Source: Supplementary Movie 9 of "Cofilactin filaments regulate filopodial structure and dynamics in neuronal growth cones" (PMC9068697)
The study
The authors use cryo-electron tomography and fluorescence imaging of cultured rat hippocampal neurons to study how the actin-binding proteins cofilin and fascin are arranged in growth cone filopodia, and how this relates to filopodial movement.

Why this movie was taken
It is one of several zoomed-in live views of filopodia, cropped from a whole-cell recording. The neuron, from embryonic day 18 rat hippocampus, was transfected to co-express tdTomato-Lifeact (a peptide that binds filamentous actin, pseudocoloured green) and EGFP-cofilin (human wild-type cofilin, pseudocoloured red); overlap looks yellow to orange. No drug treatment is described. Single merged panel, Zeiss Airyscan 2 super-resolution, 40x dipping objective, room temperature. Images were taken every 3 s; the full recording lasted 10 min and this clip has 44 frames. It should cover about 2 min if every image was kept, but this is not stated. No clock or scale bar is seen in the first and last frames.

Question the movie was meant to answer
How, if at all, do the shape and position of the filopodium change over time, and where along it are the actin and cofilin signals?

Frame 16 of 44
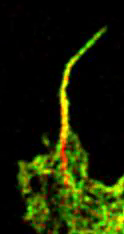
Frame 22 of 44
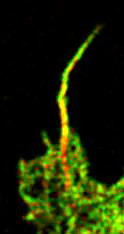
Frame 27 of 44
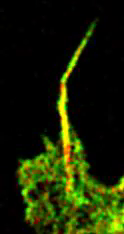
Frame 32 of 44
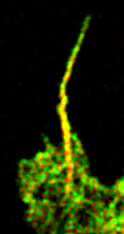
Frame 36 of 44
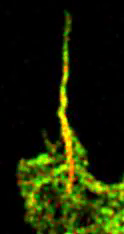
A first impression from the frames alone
Bends travel rootward as persistent marks while the bundle's inner end stays nearly fixed. Seen: the distal corner (to about frame 36) and the lower kink (to about frame 40) both descend toward the growth cone. The segment beyond them grows, total length barely changes, and the deep end of the bundle moves much less. Established: filopodial actin is added at the tip and flows rearward. Inference: the bends are material defects carried in flowing filaments, so an unlabelled shape feature could report flow speed. The shrinking distance from kink to deep end would report removal of actin within the cofilin-rich root without a visible cut. By eye the two bends also come slightly closer together late on, which could mean a flow-speed gradient or compression between them. A travelling bending wave could look similar.

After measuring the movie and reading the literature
Filopodium bends seem to ride inward actin flow
In one nerve-cell filopodium, three bends slid toward the base at about the same speed as fine fluorescence marks in its actin bundle, so they are probably carried by the flowing filaments, though this was not tested directly.

The direct tests of this idea, photoactivated actin beside a bend and myosin II inhibition, are not possible with these movies. What follows is the best indirect test.

A searching filopodium swings its tip and bends. Do the bends stay, run along as a wave, or ride the actin that treadmills from tip to root?

They travel. Curvature kymographs show three bends in this filopodium, all moving rootward at 0.9 to 1.2 px per 3 s frame, roughly 0.5 um/min by the Fig. 6a scale bar and about half that by the Fig. 6f bar. The tip meanwhile moves outward, the growth cone does not drift, and frames are consecutive. In the whole-cell recording two of the three bends can be followed to the root for about 3 min, fading midway and sharpening near the base; the third is lost. The tracker assumed a similar speed, so the faded stretch is less secure. Rootward bends are also seen in the filopodia of Movies 7 and 8, giving 3 of 3, all from one cell.

Are they marks in the material? Fine variations in cofilin-to-Lifeact ratio act as natural speckles. In the bend zone they move at -1.0 px/frame against -0.9 for curvature, and beyond both bends texture moves at about -1.3, weakly but above shuffled controls. In Movie 7 both are about three times faster, partly through retraction. In Movie 8 texture gave nothing, so the match holds in 2 of 3 filopodia. Over the long recording 11 of 14 windows show rootward texture, two show none and one is weakly tipward. Early Lifeact texture in the saturated bend zone, red texture on the distal shaft and most root texture do not support flow. Carriage by flow remains most likely, at about 75%; a wave or a rotating coil is not excluded.

The first reading also needs narrowing. The visible inner end moves inward about 9 px while the lower bend moves about 20, so it is not nearly fixed, and actin loss at the root is unproven. The late approach of the bends coincides with the upper one fading.

The paper marks this inflection point with arrowheads and describes waves reaching the base, but in the parts I read it gives no speed and no comparison with flow. Several figures were left unopened. Rearward flow is established, and an Aplysia paper I recall but could not open may already hold the idea. This is a measured new case of a known kind. Whether tip bends seed root kinks is a lead from one filopodium.

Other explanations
1. Travelling bending wave through the bundle (about 12%). For: the paper calls the Movie 8 motion a wave, and no texture motion was found there. Against: texture moves with bends in 2 of 3 filopodia.
2. Helical coil rotating about its axis, seen in projection (about 6%). For: bends of alternating sign; filopodial shafts are reported to twist. Against: texture moves at similar speed. No depth data, so not excluded.
3. Bodily sliding or retraction (about 5% in this clip). Against: tip rises from y 41 to 14 while bends descend. It does contribute in Movie 7.
4. Drift, lost frames or tracing artefact (under 2%). Against: checks.
5. Late approach of the two bends: compression or flow gradient versus the upper bend losing definition. Cannot tell.

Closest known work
Nearest opened: PMC9068697 (source, passages and Fig. 6). Same filopodium, arrowheads on the moving inflection, wave propagating to the base. New here: three bends separated, their speeds, about 3 min persistence for two, and a comparison with texture motion.
PMC8960877 (passages opened): filopodial shafts flow rearward, twist and buckle, shown with attached beads; bends were not shown as carried marks in the passages read.
PMC3281045 and PMC7296148 (abstract openings only): actin turnover and flow in growth cones; lamellipodial flow and lateral bundle drift.
Recalled, not opened (PMC22164 and PMC2150571 were guessed ids and not in the open collection; searches 28 and 35 did not find it): Katoh and colleagues 1999 on Aplysia, whose title says radial actin bundle arrangement shows the immediate past history of filopodial behaviour. If memory is right it holds the central idea already.

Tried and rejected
Drift and dropped frames: rejected. Root flow speed: too close to controls. Movie 8 texture: nothing detected, so it does not support the claim. Early Lifeact texture in the saturated zone: no flow seen. Compression from unequal bend speeds: rejected, separation is flat from frame 16 to 31. First clip match used the wrong rotation sign, redone in a check. Centreline below y about 165 jumps to nearby network late in the clip. Checks failed and were rerun.

